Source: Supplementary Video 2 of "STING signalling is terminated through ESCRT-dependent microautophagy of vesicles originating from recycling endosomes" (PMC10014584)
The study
STING is a transmembrane protein that sits in the endoplasmic reticulum until it is activated. It is known to be degraded in lysosomes after activation. The authors use mouse embryonic fibroblasts to ask how a membrane protein like STING is delivered there and what machinery is needed.

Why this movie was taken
To watch STING and Lamp1-positive compartments together at high speed in living cells. Sting−/− fibroblasts stably express mRuby3-STING (magenta) and Lamp1-EGFP (green; Lamp1 is a lysosomal membrane protein). They were stimulated with DMXAA, a membrane-permeable STING agonist, and filmed from 3 h afterwards by Airyscan super-resolution microscopy, one image every 0.4 s. There is a single panel, a small square field with both colours merged. The printed clock runs from 00:00 to 00:42, read here as 42 s; many movie frames are repeats. Scale bar 500 nm.

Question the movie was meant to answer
How do STING signal and Lamp1-positive compartments behave relative to each other over tens of seconds, and where is the STING signal at each moment?

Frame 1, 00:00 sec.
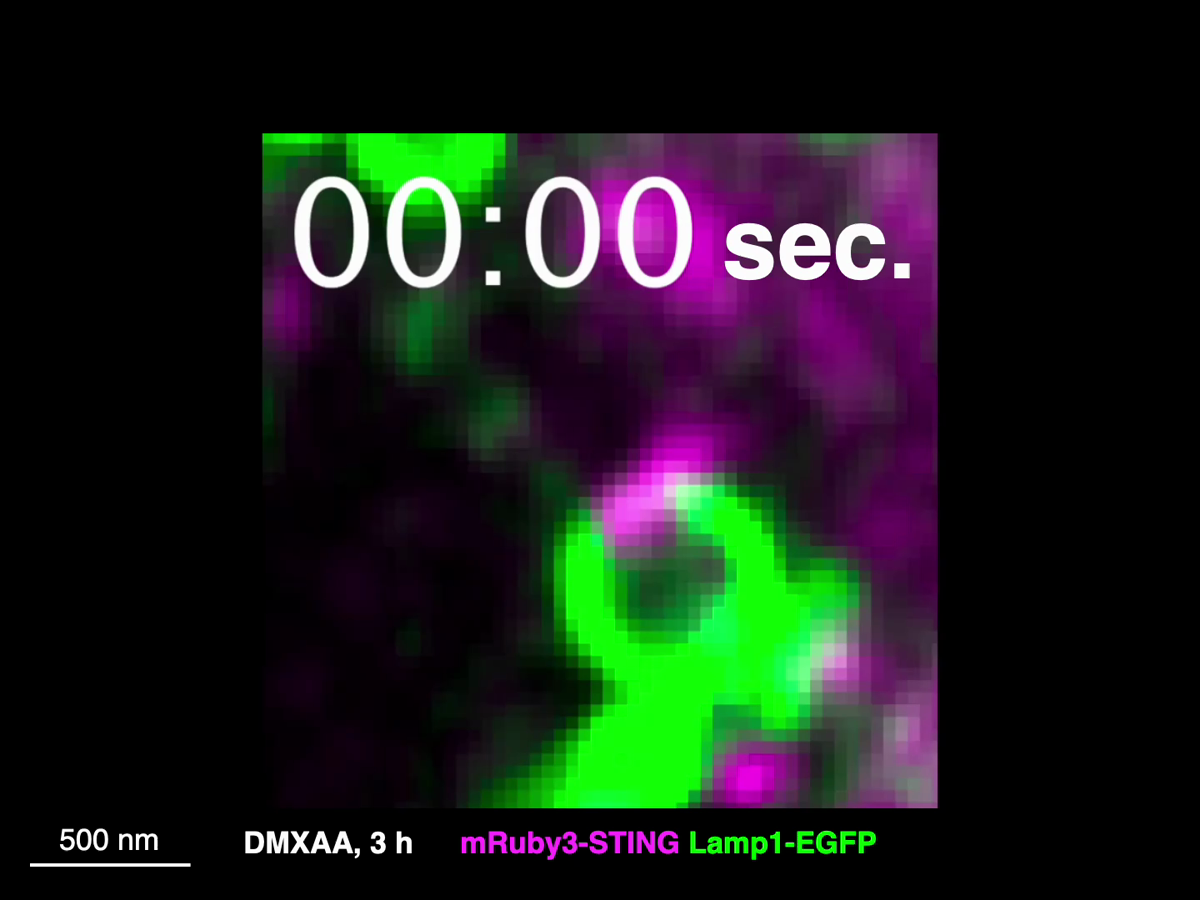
STING is an ER membrane protein that, once it binds an agonist such as DMXAA, travels through the Golgi to post-Golgi vesicles, signals from there through TBK1, and is then shut off by degradation in lysosomes. Because it spans the membrane, its carrier could deliver it by fusing with the lysosome, which would put STING into the Lamp1-bearing limiting membrane. Fused STING might spread there, or stay clustered and be budded inward by ESCRT, as proposed for STING on endosomes (PMC10267698). The carrier could instead be taken inside whole, by an autophagosome or by the lysosomal membrane itself folding around it. The movie can help separate these routes by showing whether STING enters the rim or the lumen.

Three hours after stimulation, these cells should be well into the degradation phase. Lamp1 outlines a compartment roughly 0.7 µm across, its lumen holding only faint haze of both markers, joined to or pressed against more Lamp1-rich membrane. STING is concentrated in a compact cap where the Lamp1 rim is interrupted, overlapping Lamp1 at one edge and protruding outward, so it has not spread around the rim or filled the lumen. Other STING puncta lie against neighbouring Lamp1 membrane, and weaker STING signal, probably other post-Golgi membranes, fills the cytoplasm on one side. The cap is probably a STING vesicle docked at, or starting to enter, an opening or fold in the lysosome, but one frame cannot exclude chance overlap in depth.

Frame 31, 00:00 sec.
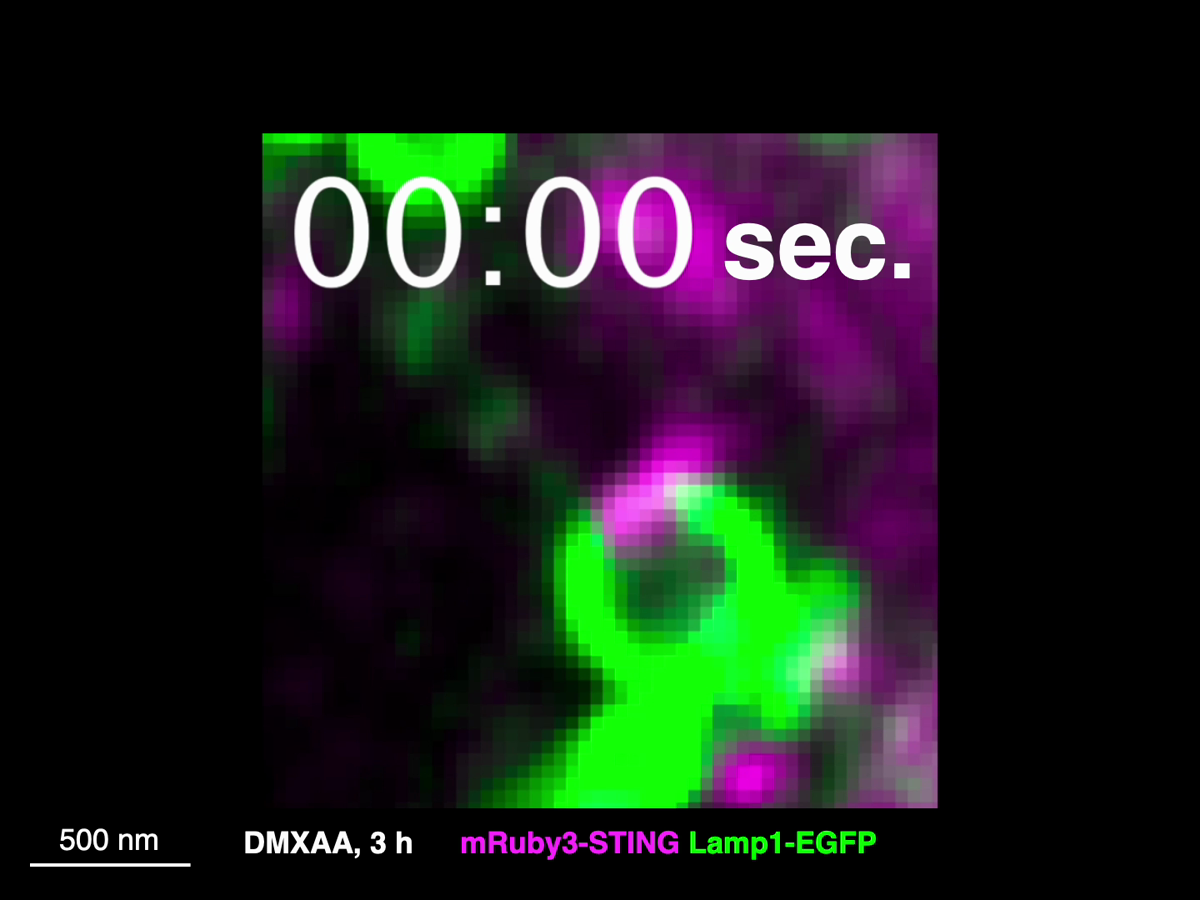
The STING cap still sits in the gap in the Lamp1 rim, and neither marker has moved. The clock has not advanced, so this is the same moment shown again: it does not show that the cap is stably docked, and it neither supports nor weakens any delivery route.

The coming seconds can be informative because of how fast membrane proteins diffuse. In other membranes, a freely mobile transmembrane protein would typically spread around an organelle this small within seconds. If the STING carrier fuses with the limiting membrane, the cap should therefore fade into the Lamp1 rim quickly, unless STING is held in clusters. If the carrier is taken in whole, STING should stay compact while it moves into the lumen and the Lamp1 rim closes behind it. A cap that merely overlaps the lysosome in depth should eventually drift away independently.

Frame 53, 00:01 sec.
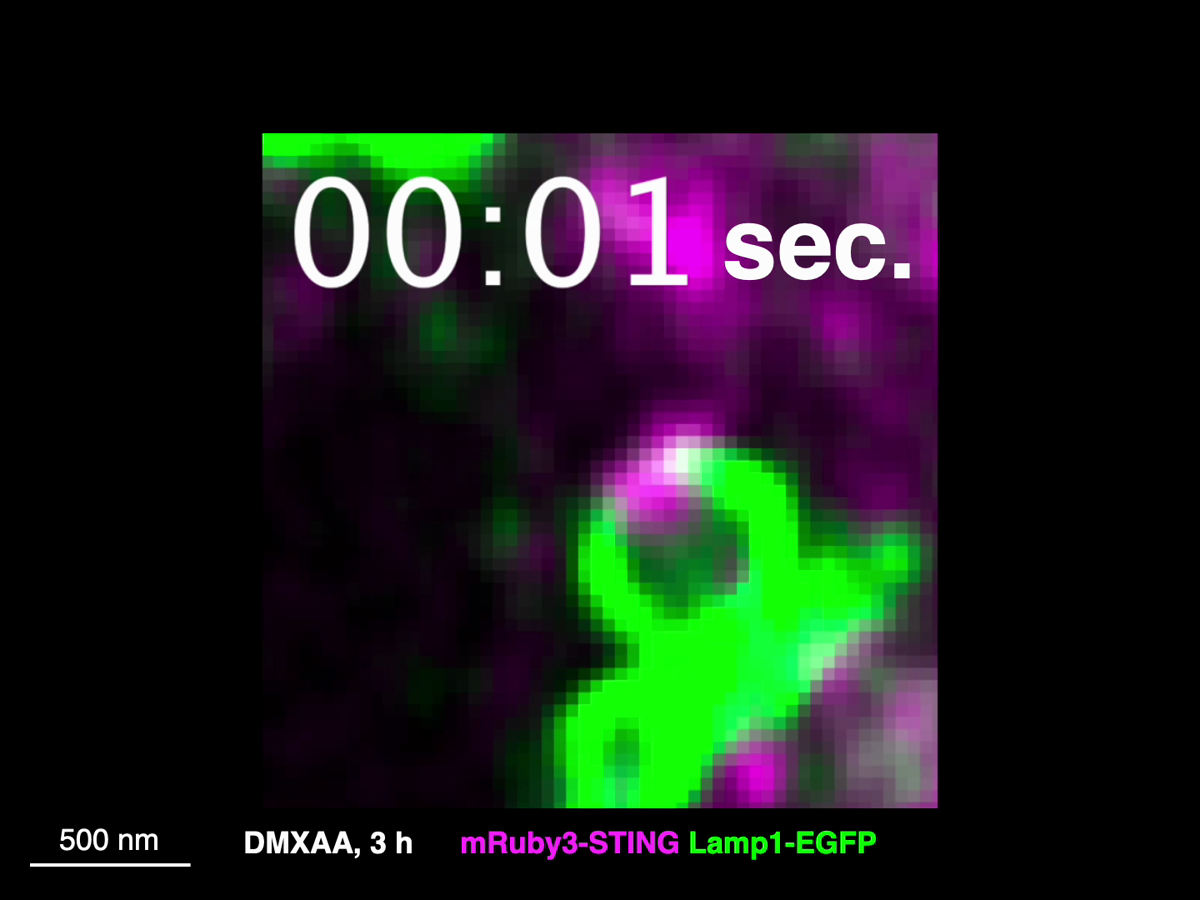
The STING cap travels with the lysosome, which favours real attachment over chance overlap in depth. In about a second the Lamp1 ring jostles back and forth and ends up roughly 100 nm away, and the cap follows it, staying in the gap in the rim. STING also stays compact: its overlap with Lamp1 at one edge fluctuates, but the cap neither disperses nor detaches. This gives no sign of free mixing after fusion, although one second is short, and dim STING beneath the brightest Lamp1 would not show in the merged image. Part of the cap now borders the lumen more closely, but that shift is within the frame-to-frame variation and does not yet show entry.

The lysosome probably already holds some STING: a small, weak patch sits against the inner face of the rim on the side away from the cap through successive images. It could be earlier cargo in the lumen, a patch in the limiting membrane, or a vesicle above or below.

The adjoining Lamp1 membrane is more dynamic, pushing a side lobe out into a tapered projection with a small bulb at its tip. This could be a tubule pulled by motors or a neighbouring vesicle sliding past. STING remains along that membrane's outer edge.

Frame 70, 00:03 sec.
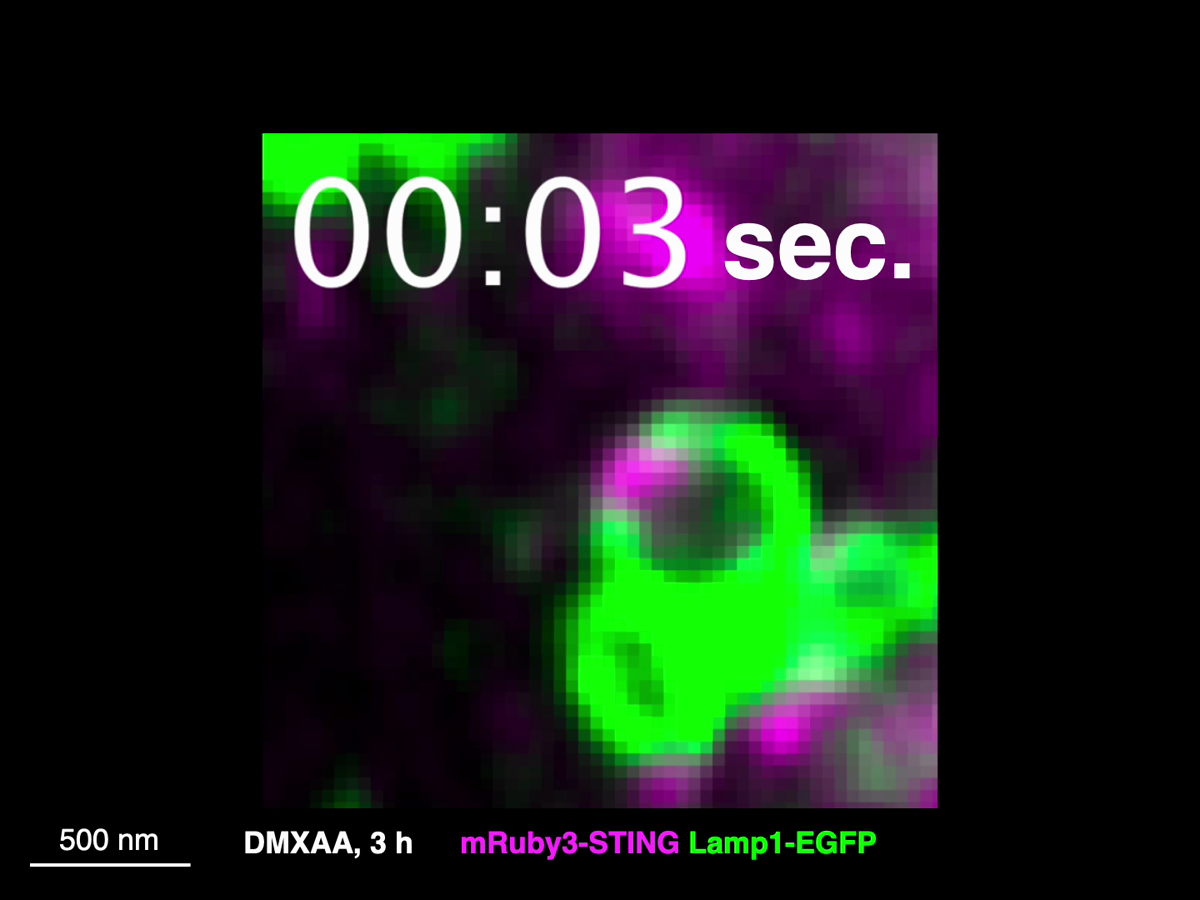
The STING cap and the gap it sits in move together around the lysosome, so the ring is probably turning under the cap's side or the gap is sliding along the rim. Since the start both have shifted by roughly 30°, and the Lamp1 arm on the side they leave has lengthened behind them. A pale Lamp1 arc also lies across the top of the cap from about 2 s, and by 3 s STING occupies a patch between that arc and the opposite rim tip, its inner edge facing the lumen. This could be lysosomal membrane folding around a STING vesicle, but a turn or tilt that brings rim in behind the cap explains the arc as well. The gap is not closed. The cap has not dispersed, which weakens simple fusion with free mixing, and the faint haze inside the lumen is too weak to call entry.

The lower Lamp1 mass shifts toward the ring, revealing a rounded end and its own narrow lumen, so it is probably a second lysosome pressed against the first. The side projection widens and shows a dim centre, making the neighbouring-vesicle reading likelier than a tubule. The STING punctum beside them stays outside and compact.

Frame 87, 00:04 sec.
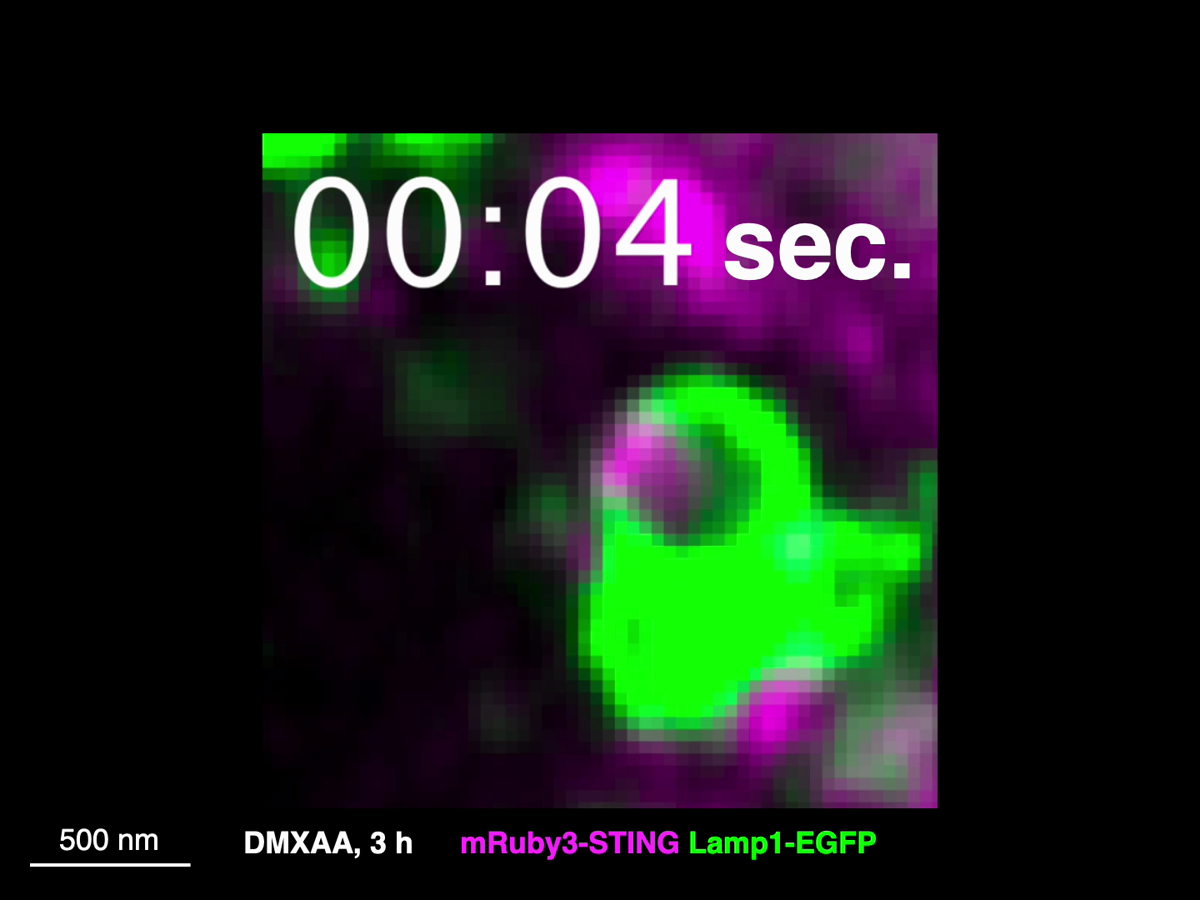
STING now reaches further into the lysosome while staying concentrated at the gap. Over this second its weaker inner portion spreads across roughly the adjoining half of the lumen and persists through successive images, so it is more than the haze noted at 3 s. The Lamp1 arc over the cap's far side also strengthens and becomes continuous with the rim, but the outer face of the cap still lacks a strong Lamp1 layer. This fits a STING vesicle sinking inward as lysosomal membrane wraps it, probably incompletely. Tilt, or STING lying above or below the lumen, could look similar. STING still does not spread around the rim.

Meanwhile, a small Lamp1 vesicle crosses the nearby cytoplasm in a nearly straight line at about 1.4 µm/s, a speed typical of microtubule motors. It passes without joining the lysosome. The second lysosome's lumen nearly disappears, probably through a focal shift, while the other STING punctum stays outside against it.

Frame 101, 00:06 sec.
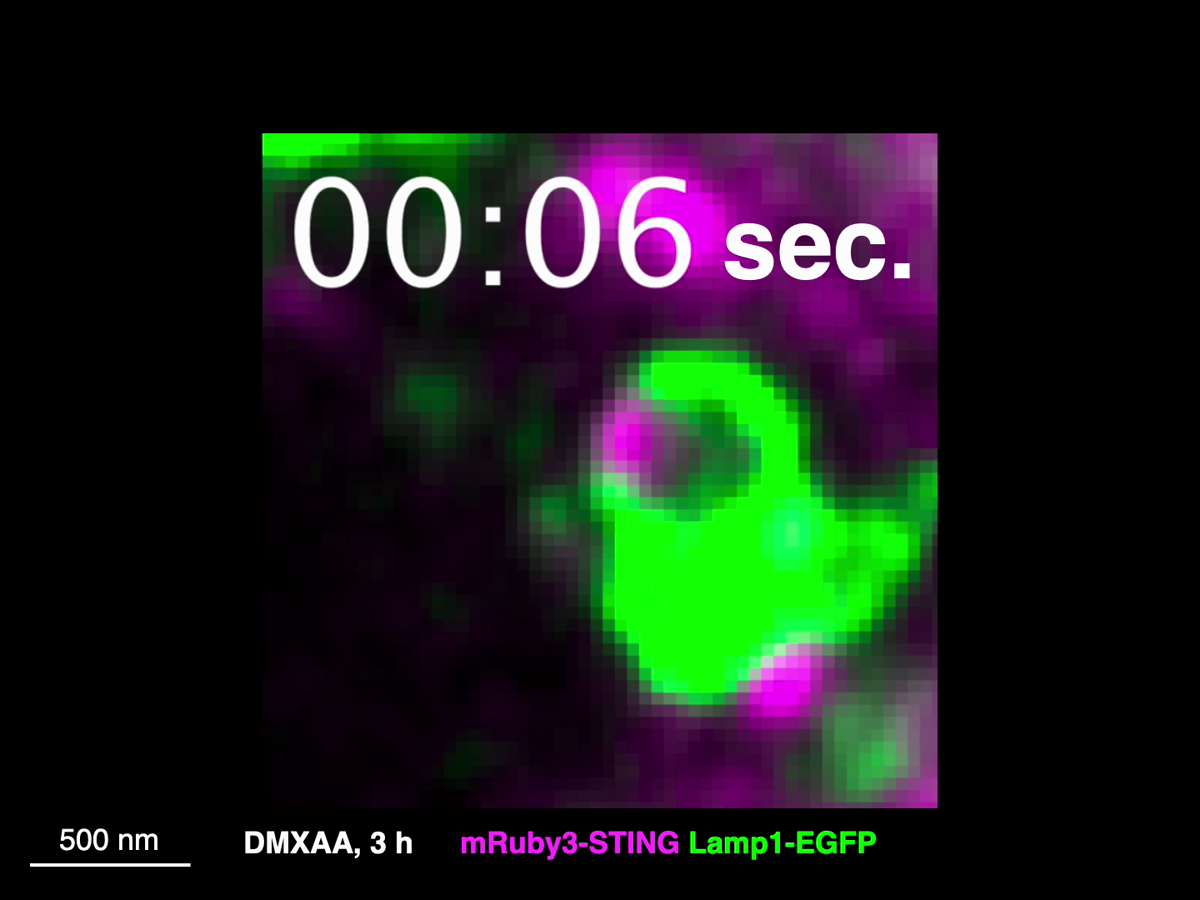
STING remains held at the mouth of the lysosome, without steady progress inward. The cap dims around 5 s, then recovers; its weak inner signal briefly reaches toward the far side of the lumen before retreating to the cap's side by 6 s. The Lamp1 arc also fails to hold: its pale overlap with STING strengthens late in the fifth second, but by 6 s the upper rim ends bluntly beside a bright, outward-facing cap. The sinking and wrapping I inferred at 3 to 4 s were therefore probably partly fluctuation, from the vesicle or lysosome turning and rocking through focus or from a reversible membrane fold.

The attachment itself looks stronger. The cap stays in the gap as the lysosome pair shifts by several tens of nanometres, and cap and gap together have moved about 50° around the ring since the start, which an unattached vesicle would not do. After about six seconds the cap still has not dispersed, further weakening fusion with free mixing, though clustered STING could resist dispersal. The second STING punctum likewise stays compact against its lysosome, overlapping Lamp1 only along their contact.

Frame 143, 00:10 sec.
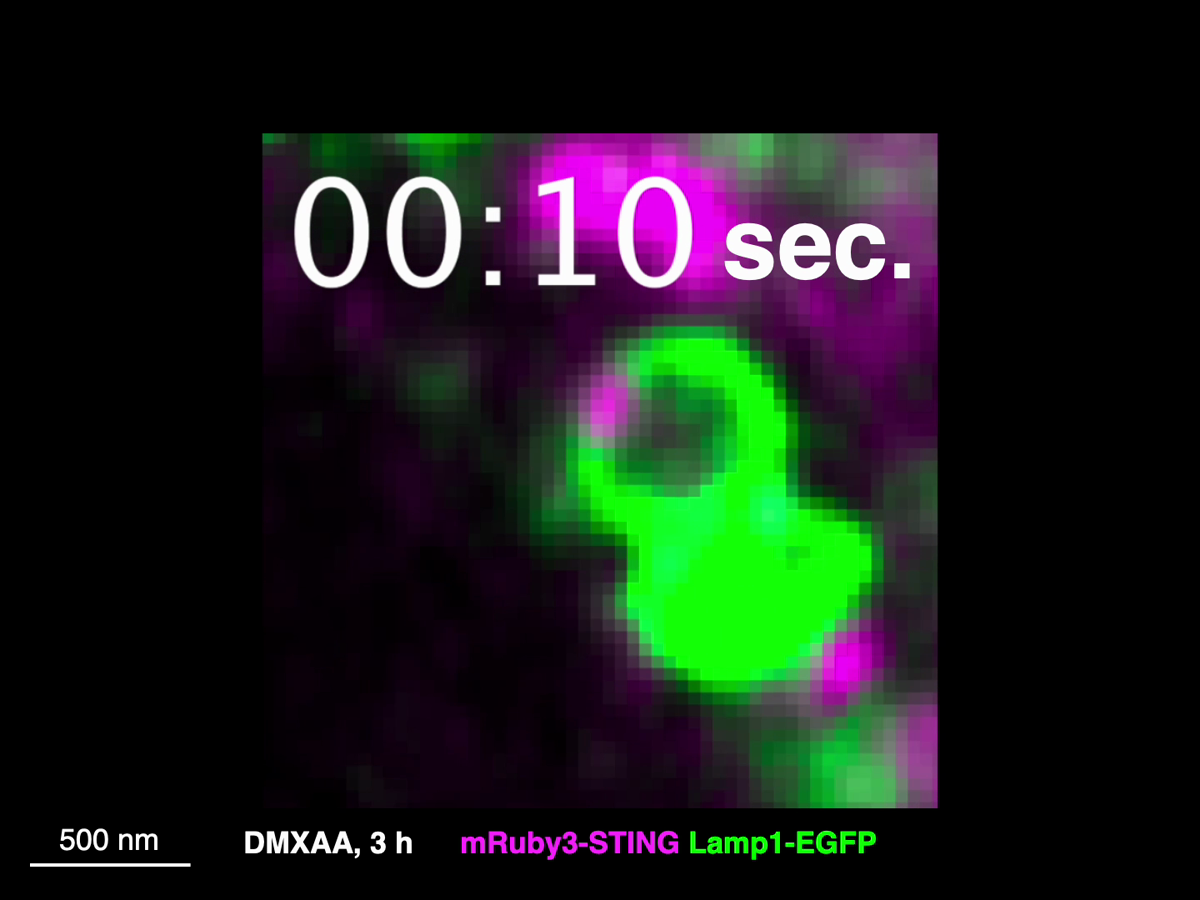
The STING cap keeps its place in the lysosome's rim while the lysosome changes shape around it. The lysosome becomes rounder, and Lamp1 closes in from both sides, narrowing the gap. By 10 s the cap is smaller and lies almost in line with the rim, with only a faint, shifting haze in the lumen. STING could be partly wrapped by lysosomal membrane, partly out of focus, or a clustered patch within the limiting membrane. The cap's loss of size without a matching gain around the rim or in the lumen shows neither free mixing nor completed uptake.

The two lysosomes pull slightly apart, leaving a waist between them, but stay in contact; the cap follows its own lysosome, further supporting attachment. The side projection draws into the second lysosome's outline by about 8 s, so it may be part of that membrane after all. The other STING punctum slides roughly 100 nm around that lysosome's edge and loses most of its Lamp1 overlap, suggesting a looser contact than the cap's.

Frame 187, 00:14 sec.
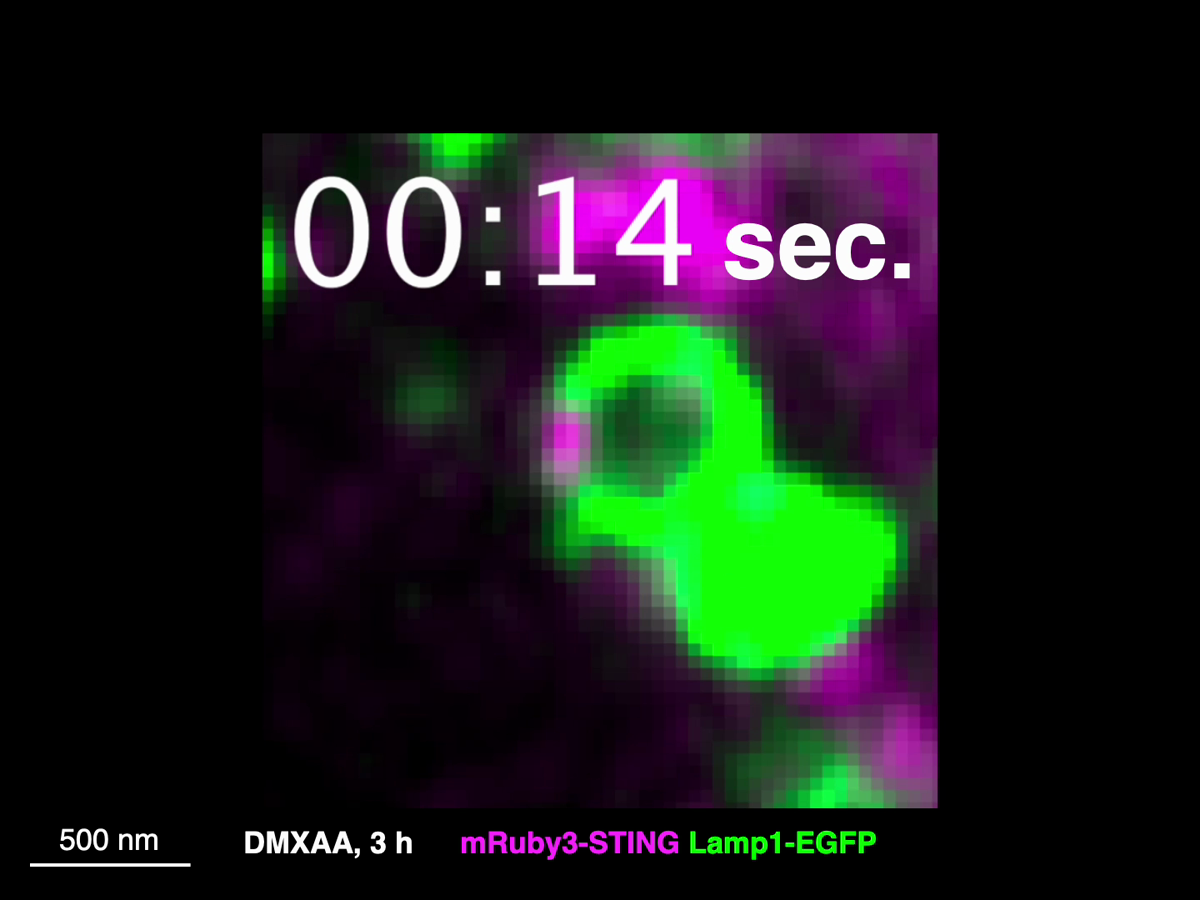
The STING cap stays seated in the opening of the lysosome's rim even as that opening shifts around the organelle. Between 10 and 14 s the Lamp1 arm above the cap reaches further down and the arm below shortens, and STING moves with the gap by some 35°. The lysosome has probably turned, carrying the cap with it, which again argues for attachment. Lamp1 has not kept closing in, so the narrowing at 10 s was not progressive sealing. STING briefly faces the lumen around 12 s but ends flush with the rim or slightly outside it.

From about 13 s a second, weaker STING patch lies against the inner face of the rim roughly opposite the cap, on the side away from it as in the first two seconds, and persists to 14 s. The cap does not weaken when it appears, so wholesale transfer from the cap is unlikely; earlier lumenal cargo, a membrane patch, or STING above or below could all look like this.

The two lysosomes are pulled about 100 nm in opposite directions, deepening the notch between them without separating, perhaps by opposing motors. The other STING punctum fades beside the second lysosome after a brief overlap with Lamp1 near 12 s. Movement out of focus is likelier than uptake, since weak signal remains outside.

